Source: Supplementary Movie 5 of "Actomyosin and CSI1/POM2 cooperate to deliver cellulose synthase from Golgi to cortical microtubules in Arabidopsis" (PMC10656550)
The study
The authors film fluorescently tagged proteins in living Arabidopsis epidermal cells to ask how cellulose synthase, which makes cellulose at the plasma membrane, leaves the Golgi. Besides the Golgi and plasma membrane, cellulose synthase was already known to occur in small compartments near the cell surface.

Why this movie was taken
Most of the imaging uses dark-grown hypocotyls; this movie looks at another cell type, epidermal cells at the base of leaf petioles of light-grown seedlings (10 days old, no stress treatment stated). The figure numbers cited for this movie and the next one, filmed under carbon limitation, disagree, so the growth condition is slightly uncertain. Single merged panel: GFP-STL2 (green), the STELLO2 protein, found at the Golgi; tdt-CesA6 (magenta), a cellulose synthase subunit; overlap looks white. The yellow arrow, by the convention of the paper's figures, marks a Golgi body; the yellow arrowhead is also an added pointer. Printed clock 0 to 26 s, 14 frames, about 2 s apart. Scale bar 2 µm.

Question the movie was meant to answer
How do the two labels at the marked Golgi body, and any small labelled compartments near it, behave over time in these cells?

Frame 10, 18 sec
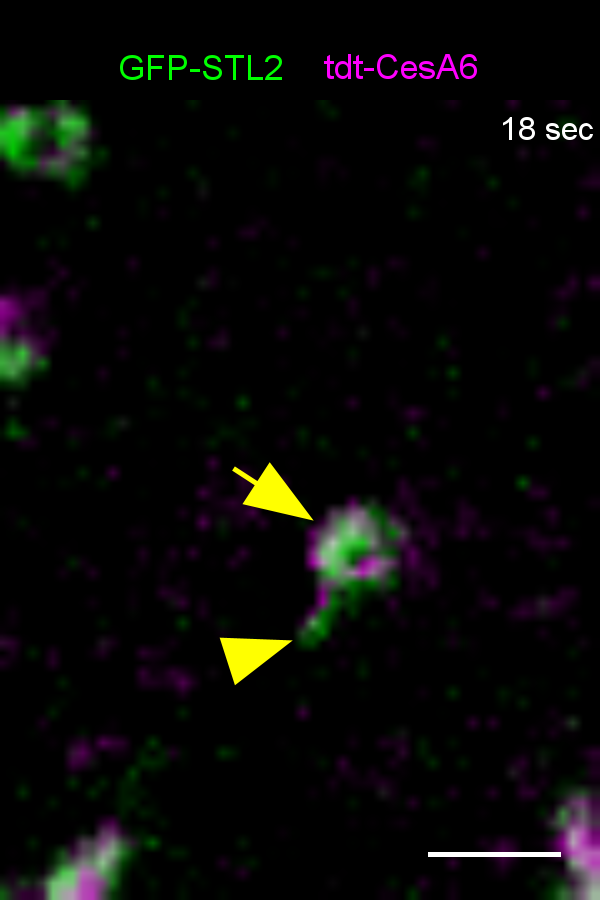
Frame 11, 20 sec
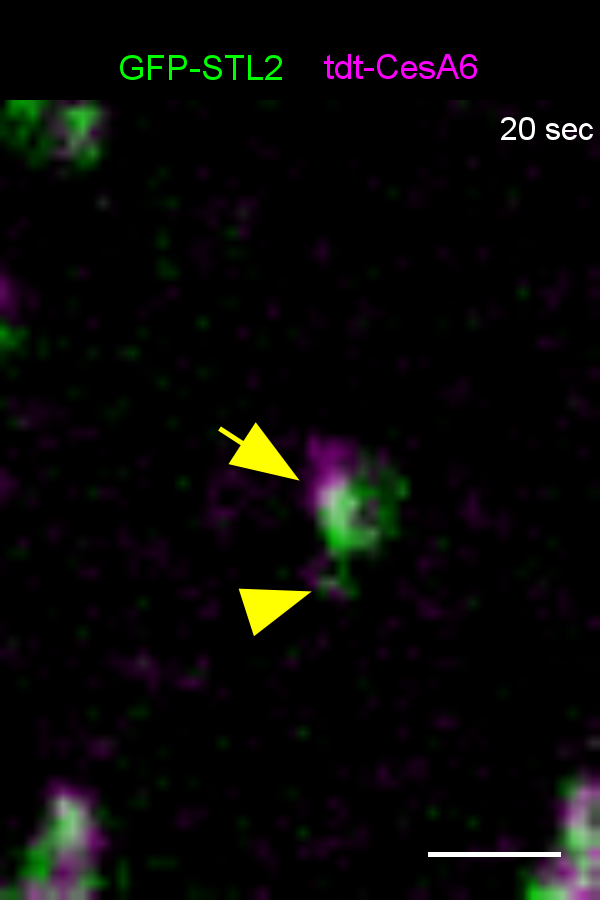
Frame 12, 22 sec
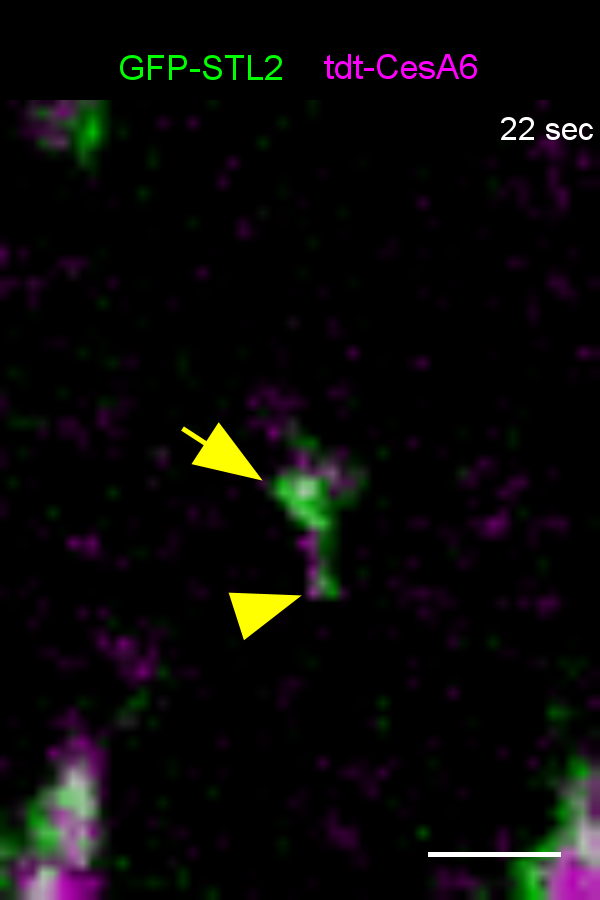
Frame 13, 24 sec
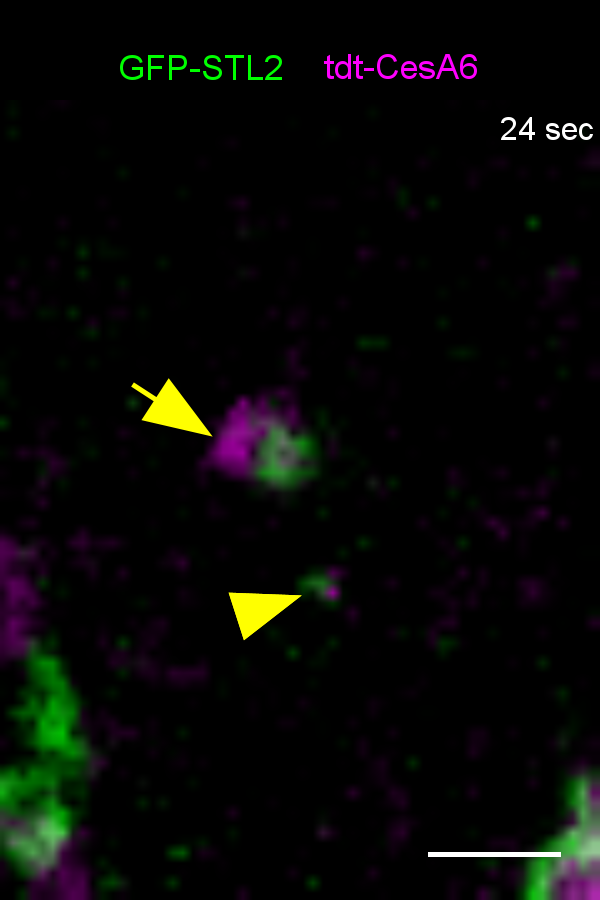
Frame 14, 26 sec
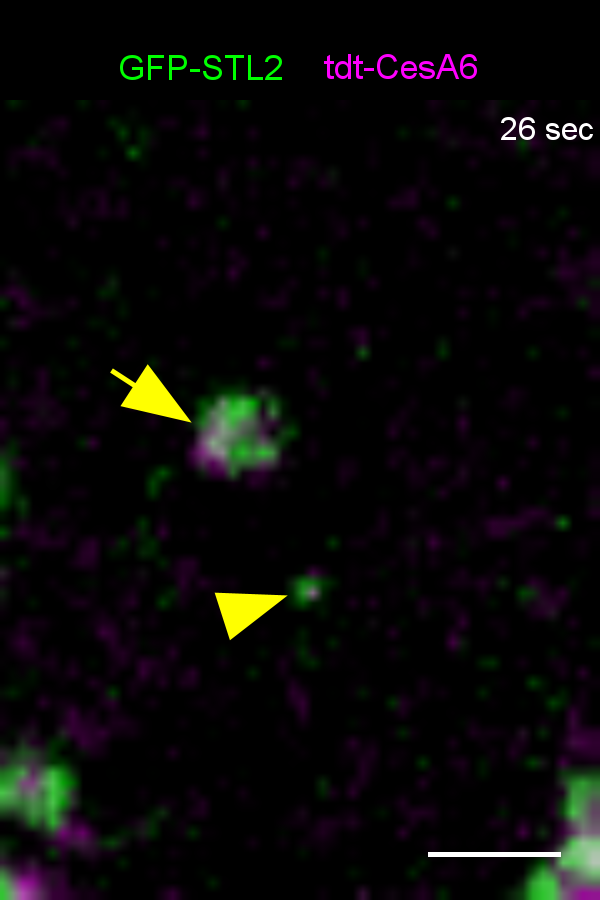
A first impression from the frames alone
A double-labelled compartment arises by drawing out and breaking a Golgi tubule. Seen: an STL2 stub at 16 s becomes a roughly 1 µm strand at 18 s and a thin neck at 20-22 s. By 24 s it is a separate spot holding both STL2 and CesA6, and it is still separate at 26 s. Known: STELLO2 is treated as a Golgi protein that helps assemble CesA complexes, so leaving with the cargo is unexpected. Inference: part of the Golgi membrane, with its assembly factor, is released by tubulation rather than by coated-vesicle budding of CesA6 alone. It is one event, supported by two separated frames.

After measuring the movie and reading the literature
Golgi tail breaks off a double-labelled compartment
In one petiole-cell event, a Golgi body pulls out a thin membrane tail and leaves behind a small dot carrying cellulose synthase and STELLO2; this is the source paper's own headline result, and the cellulose-synthase signal around the Golgi and dot in the movie's last frame repeats the frame before it, so it is not independent evidence.

Cellulose synthase must leave the Golgi before it can work at the plasma membrane. The first reader saw one Golgi body in a petiole cell draw out a strand, which broke and left a dot carrying CesA6 and the Golgi protein STELLO2.

First, what cannot be shown here. No membrane marker, bleaching, coat protein or microtubule label was imaged in this movie, so fission is inferred and 'rather than coated-vesicle budding' is untested.

One event is there. An STL2 stub lengthens to a tail of about 1 µm. CesA6 in the tail is weak at 18-20 s and clear at 22 s. By 24 s a dot lies about 0.2 µm from the former tail tip, while the Golgi is over 2 µm away. The gap reads zero, but the blacks are clipped. The double-label score is 53, against a 99th percentile of 18.9 among 1,207 background peaks. CesA6 alone is less secure: its peak ranks third among 1,936 background magenta peaks.

The reader counted two separated frames. That holds for STL2 (2 of 2), but CesA6 has one independent frame. Around the Golgi and dot, the 26 s magenta is the 24 s magenta moved 20 pixels left (Golgi r = 0.9993, residual about one grey level). Surroundings do not match, and green is new. I cannot tell whether this arose in export, registration or assembly, and infer no cause. The 10 s panel of Supplementary Fig. 4c looks like the same frame.

The wider conclusion survives. Both other movies with both labels show the sequence (2 of 2), and their dots do not show this repeat. Tails of STL2 nearly lack SYP32, and SYP61 does not mark the separated dot in Movie 4. In Movie 8 a tail retracts instead. These are author-selected examples; the paper counts 42 ruptures in 71 hypocotyl events, and gives no such count for petiole cells in what I read.

None of this is new. The abstract, Fig. 1j,k, Supplementary Fig. 4c,d and the title of this very movie report it. The earlier STELLO paper, opened at keyword passages, does not describe tails there. The finding scores low. The repeated magenta patch is a caution about this movie, best resolved with the raw files.

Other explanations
1. Tail not severed, only too thin or out of focus: about 8%. For: clipped blacks, single plane, two frames. Against: zero signal along the gap. The paper scores 42/71 hypocotyl events as ruptures and 29/71 as failures, so not every tail breaks.
2. Unrelated compartment crossing the plane: about 4%. For: 2 s sampling, single plane. Against: dot appears about 0.2 µm from the tail tip; same sequence in Movies 2, 4 and 6.
3. CesA6 in the separated dot is chance noise or processing (STL2 rupture still real): about 8%, overlapping with the others. For: repeated patch; single-channel peak not unique. Against: CesA6 in the tail at 18-22 s, coincidence with an STL2 dot, Movies 2 and 6.
4. Codec or temporal processing made the repeated patch: not excluded, since the original file stream was not examined; less likely because only one channel is affected. No cause or intent is inferred.
5. TGN or whole-Golgi fragment: disfavoured by Movies 3 and 4 and Supplementary Fig. 3.

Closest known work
PMC10656550 (opened; source paper) is the nearest: same movie, event and interpretation. Left as new: nothing biological. The 'rather than coated-vesicle' wording is the first reader's; the paper says 'non-canonical route'.
PMC4906169 (opened, keyword passages): STELLO proteins at the Golgi interacting with CesAs (abstract); the passage found mentions SmaCC/MASC only as a known post-Golgi route, with no STL tails.
PMC8745698 (not opened, abstract only): actin and myosin XI in later vesicle tethering at the plasma membrane.
PMC9321575, PMC11425716 (not opened, search hits): other Golgi enzymes for cellulose; CesA6 localisation methods.

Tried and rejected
Chance double-channel noise peak: rejected at 24 s, though CesA6 alone does not pass as unique. Whole-frame repeat: rejected, green and surrounding magenta differ. Fixed channel misregistration: rejected in the main movie, offset varies; Movie 2 has a steady small offset of about 0.1-0.2 µm, too small to matter here. Dark halo around the repeated patch: not distinctive. High tile correlation alone: rejected as evidence. Similar repeats of the dots in Movies 2 and 6: not found. Movie 6 segmentation partly merged dot and other objects or pointers, so its intensities are not used. One SYP32 region (frame 8) fell on empty background and is not used. In the main movie the 13-14 whole-frame channel offset in a check (232, -353) reflects neighbouring Golgi and is not used.

